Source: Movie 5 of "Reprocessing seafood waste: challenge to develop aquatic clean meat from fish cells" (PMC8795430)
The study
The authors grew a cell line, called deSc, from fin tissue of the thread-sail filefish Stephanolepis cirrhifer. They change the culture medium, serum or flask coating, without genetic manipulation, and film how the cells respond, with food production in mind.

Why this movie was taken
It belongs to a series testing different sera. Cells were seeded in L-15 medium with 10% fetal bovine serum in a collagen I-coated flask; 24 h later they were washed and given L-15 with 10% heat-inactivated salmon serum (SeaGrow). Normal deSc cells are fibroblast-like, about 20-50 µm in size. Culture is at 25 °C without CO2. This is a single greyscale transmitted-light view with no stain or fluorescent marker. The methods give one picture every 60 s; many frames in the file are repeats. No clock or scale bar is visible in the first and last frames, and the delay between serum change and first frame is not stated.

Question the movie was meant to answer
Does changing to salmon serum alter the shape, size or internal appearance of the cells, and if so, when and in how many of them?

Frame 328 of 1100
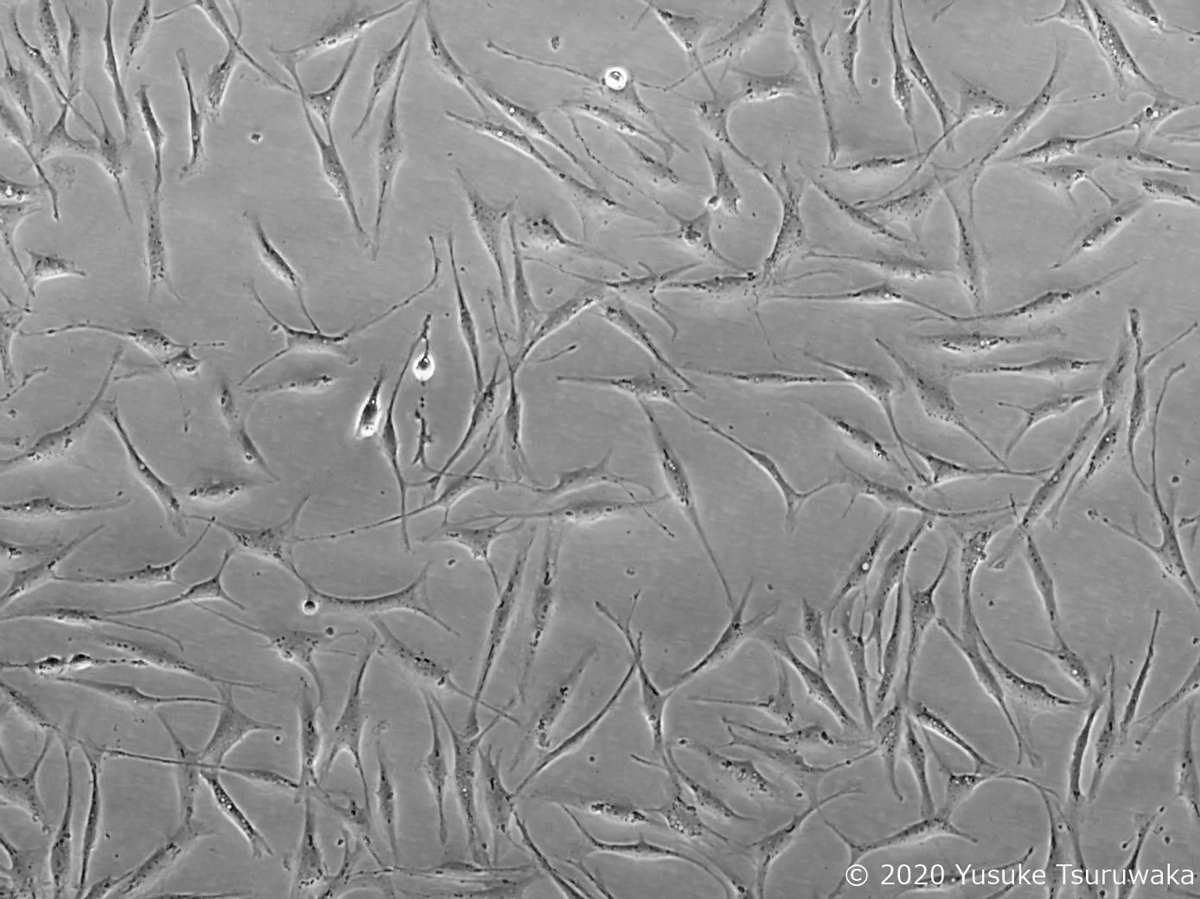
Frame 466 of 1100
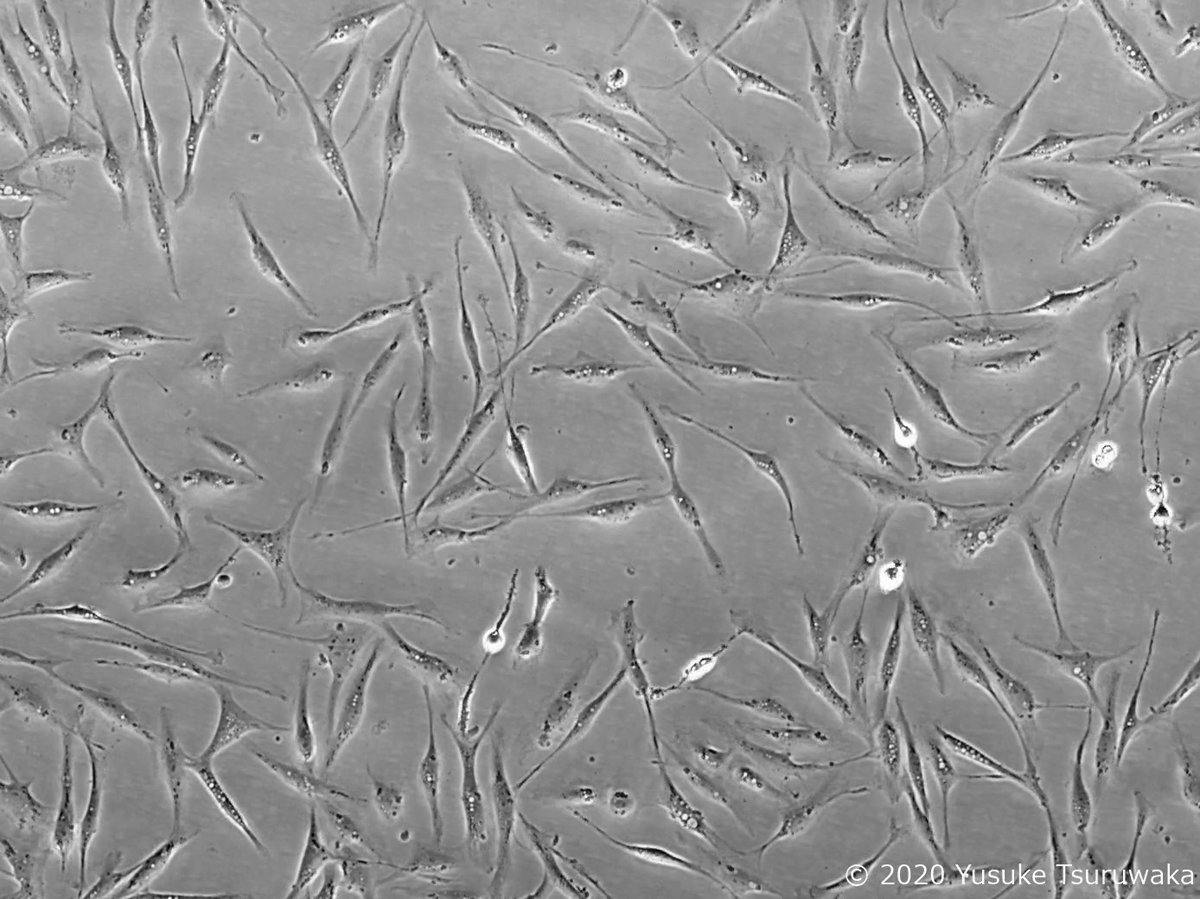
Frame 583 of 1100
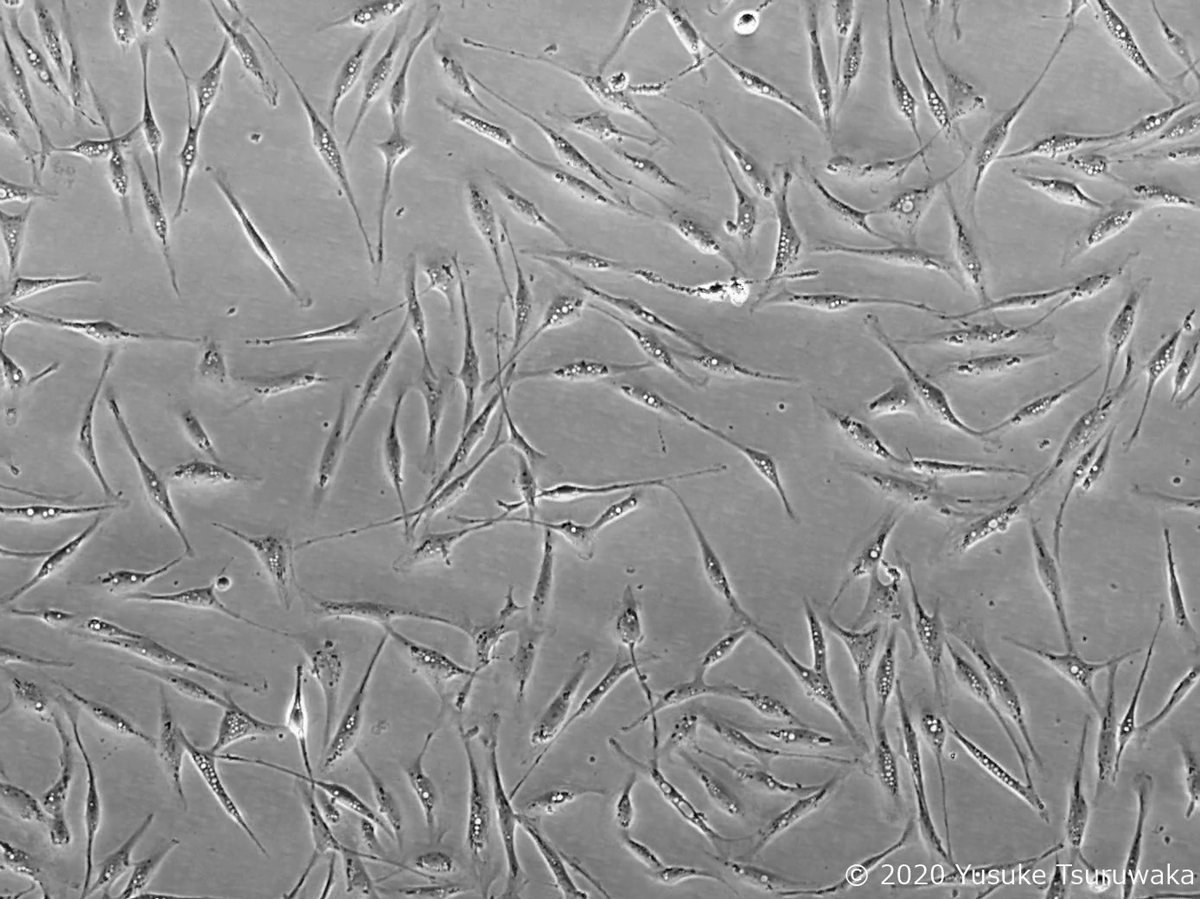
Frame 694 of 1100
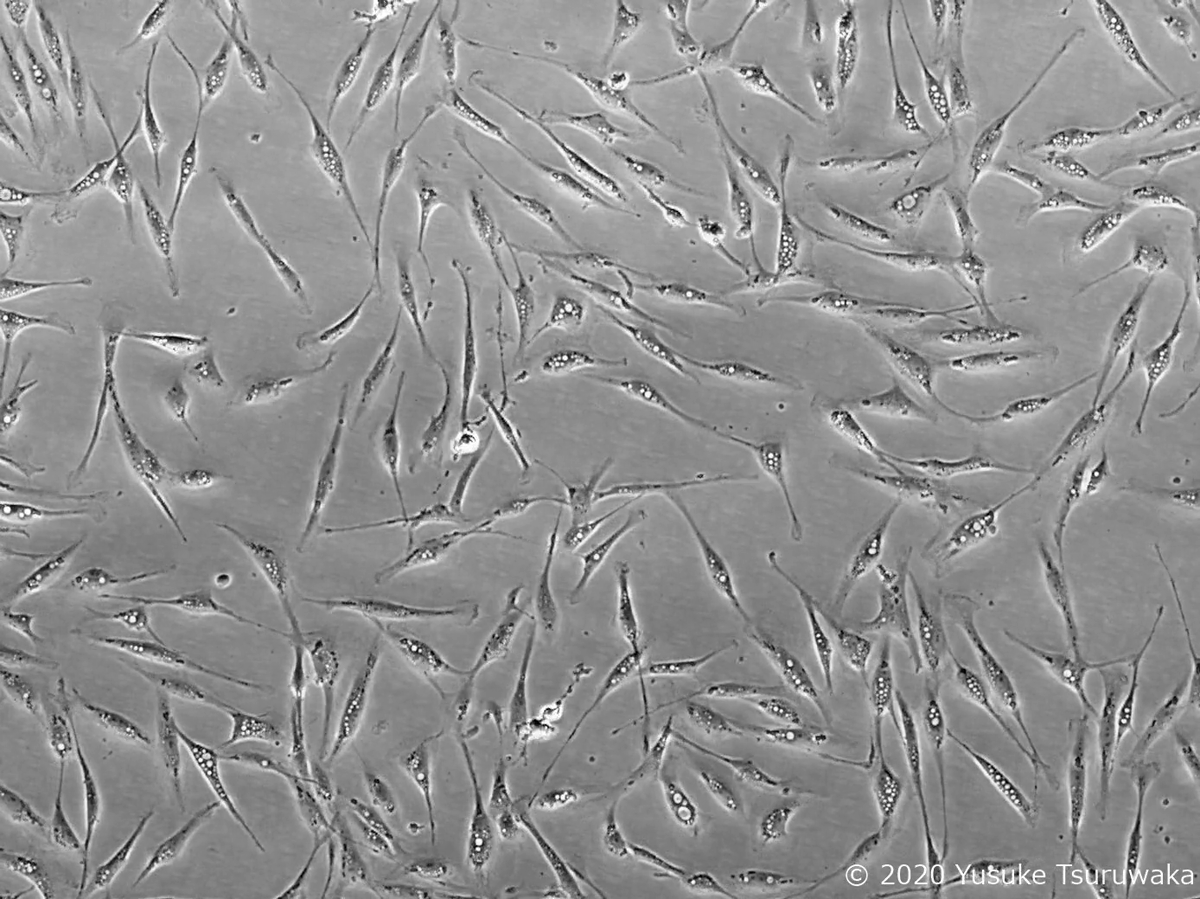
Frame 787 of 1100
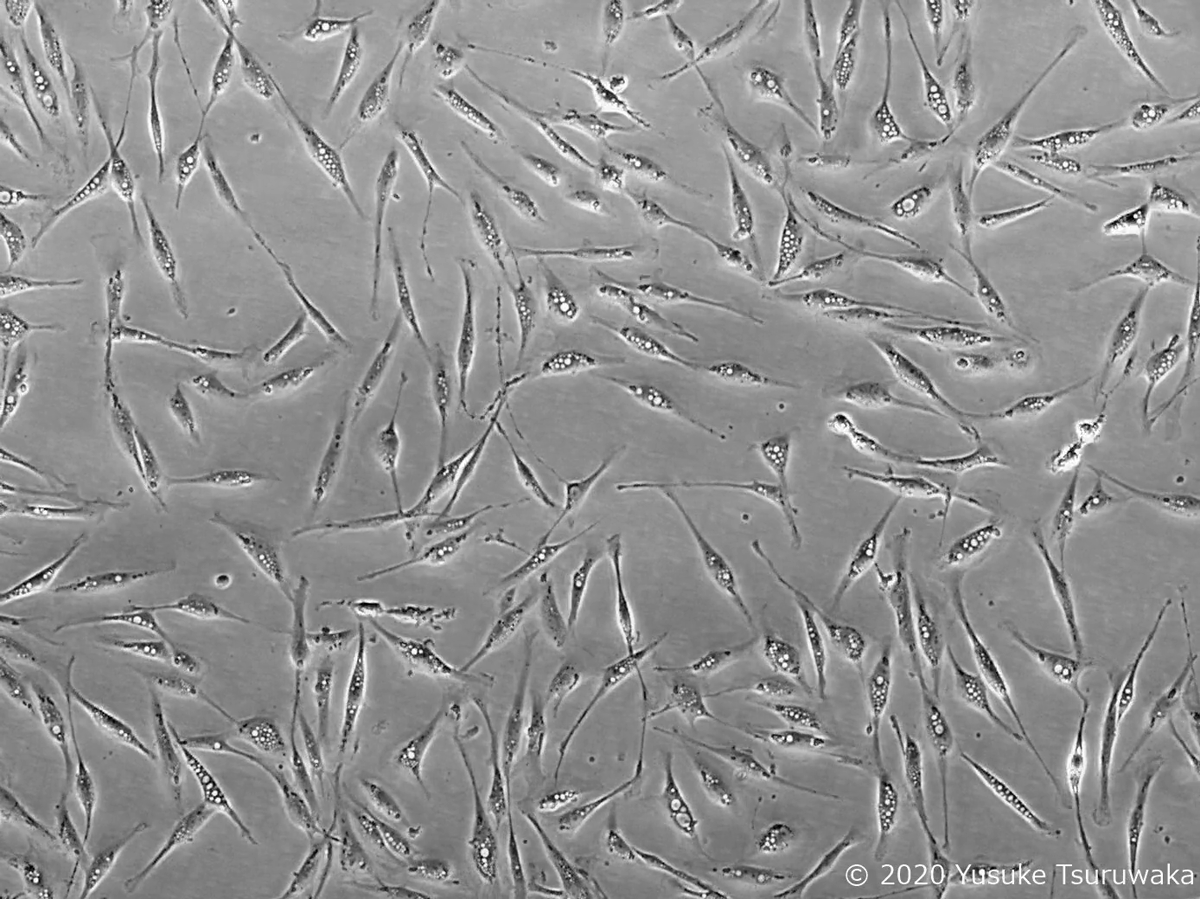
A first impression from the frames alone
Bright vesicles fill most cells after a lag, while the cells stay spindle-shaped and keep dividing. Seen: early cells have mainly small dark granules. Bright round vesicles are rare before about frame 280-330, common by 466-583, and large and widespread from 694. Established: loaded serum lipid, swollen endosomes and vacuoles can all look bright and round without a stain. Inference: the lag and steady growth fit progressive uptake and storage. A shift in fibroblast identity is not required, because spindle form and division persist. Macropinocytic or osmotic vacuolation is an equally direct reading.

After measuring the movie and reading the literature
Fish fin cells fill with fat droplets
In the one film of fish fin cells kept in salmon serum, most cells gradually fill with bright droplets that the source paper stained as fat in similar cultures, and at least a few droplet-bearing cells divide.

What cannot be tested comes first. There is one salmon-serum film, with no matched control, no stain on the filmed cells, no delipidated serum and no adipocyte marker. The film can show that droplets appear, not why.

They do appear. Early cells carry only fine dark granules; a few bright beads are visible by about frame 283, many cells have them by 467-583, and by the end most cell bodies are filled. Cell-sized peaks above a vesicle-area threshold go from 15% of 182 at frame 25 to 94% of 248 at frame 1099, and strict bright spots from 31 to 1464. These numbers exaggerate. The area measure already flags 36% of peaks at frame 163, where the eye sees almost no vesicles; dark spots rise fivefold too, and contrast doubles. The counts rise from the start and then level off between frames 241 and 377, so the 'lag' rests on the eye. Artefact alone does not explain it: individual cells gain discrete beads while fixed specks beside them stay dark.

Cells remain mainly spindles by eye, and some droplet-bearing cells divide: 5 clear cases among 26 scored divisions. A test of whether fuller cells divide less found no difference in 24 divisions (p = 0.32), but with a noisy measure.

Two comparison movies lack the packed droplets by eye: bovine serum and AIM V with bovine serum. In the latter my detector rises anyway, 236 to 1149, because it marks spindle edges, so the comparison is visual.

The source paper already reports the result for this very movie: granules at five hours, droplet-filled 'adipocyte-like' cells at eight, with BODIPY, Oil Red O and gas chromatography. That makes vacuoles unlikely as the main content, although a few cells hold very large pale bodies.

The first reader's doubt about a change of identity is reasonable but undecided. I found no adipocyte gene in the passages read. The C20:5n-3 peak labelled only in salmon-serum cells fits uptake from serum; that is my inference. Mackerel cells given lipid look adipocyte-like without raised PPARG, eel cells take up oleic acid and grow, and droplet-bearing 3T3-L1 cells have been filmed dividing.

One mismatch: the text says cells become round and larger; this film ends with spindles, and larger round cells are in Fig. 4a. Unknown start delay prevents checking the stated hours.

Verdict: a real effect, already reported; storage rather than differentiation is plausible, not shown.

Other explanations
1. True adipocyte differentiation as a necessary part (the authors' reading), about 20%. For: stained fat, larger round loaded cells in Fig. 4a. Against: no marker genes in what I read; spindles at the film's end; 5 of 26 scored divisions clearly in droplet-bearing cells, though early adipogenic cells can also divide; authors say the state reverses, data not shown. The film cannot decide.
2. Fluid-filled vacuoles or swollen endosomes as the main content, about 7%. For: a few cells have very large pale bodies (#4, 12, 34, 44, some of which may be the same cell). Against: positive lipid stains in parallel cultures.
3. Focus or contrast as main cause, under 3%. For: contrast doubles, dimming, jump at frame 23. Against: individual cells gain discrete beads while fixed specks in the same view stay dark.
4. Culture age or density, about 5%. Against: Movie 1 grows dense with no such droplets, but it is not matched.

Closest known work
Nearest: PMC8795430 (source, opened): same finding from the same movie, with stains. Left over: a rough time course and a few droplet-bearing divisions.
PMC5407891 (passages opened): phase-contrast film of droplet-containing 3T3-L1 cells dividing; mammalian and hormone-induced. It removes most novelty from the division point.
PMC10060565 (passages opened): mackerel cells given lipid mixture look adipocyte-like without PPARG increase; muscle origin, inducers, 7-14 days.
PMC12635220 (passages opened): eel preadipocyte lines absorb oleic acid, store lipid and proliferate; defined fatty acid, not serum.
PMC4047485 (same group, passages opened): scorpionfish fin cells grown in SeaGrow; no lipid or droplets in the passages returned.

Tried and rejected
Do heavily loaded cells avoid division? 24 of the 26 scored divisions could be measured (2 skipped, no nearby cell peak): mean load rank 0.55, p = 0.32, 6 of 24 in the top quartile. No effect found. The measure scores halos and was not checked against eye-scored loaded and unloaded cells within one frame, and pre-division rounding may add halo, so this null is weak.
Raw rounding counts rejected as a mitotic rate: loaded cells trigger the detector late. First tracker too permissive; a check gave no output. Automatic comparison with Movies 2 and 3 rejected: spindle edges and debris are scored.

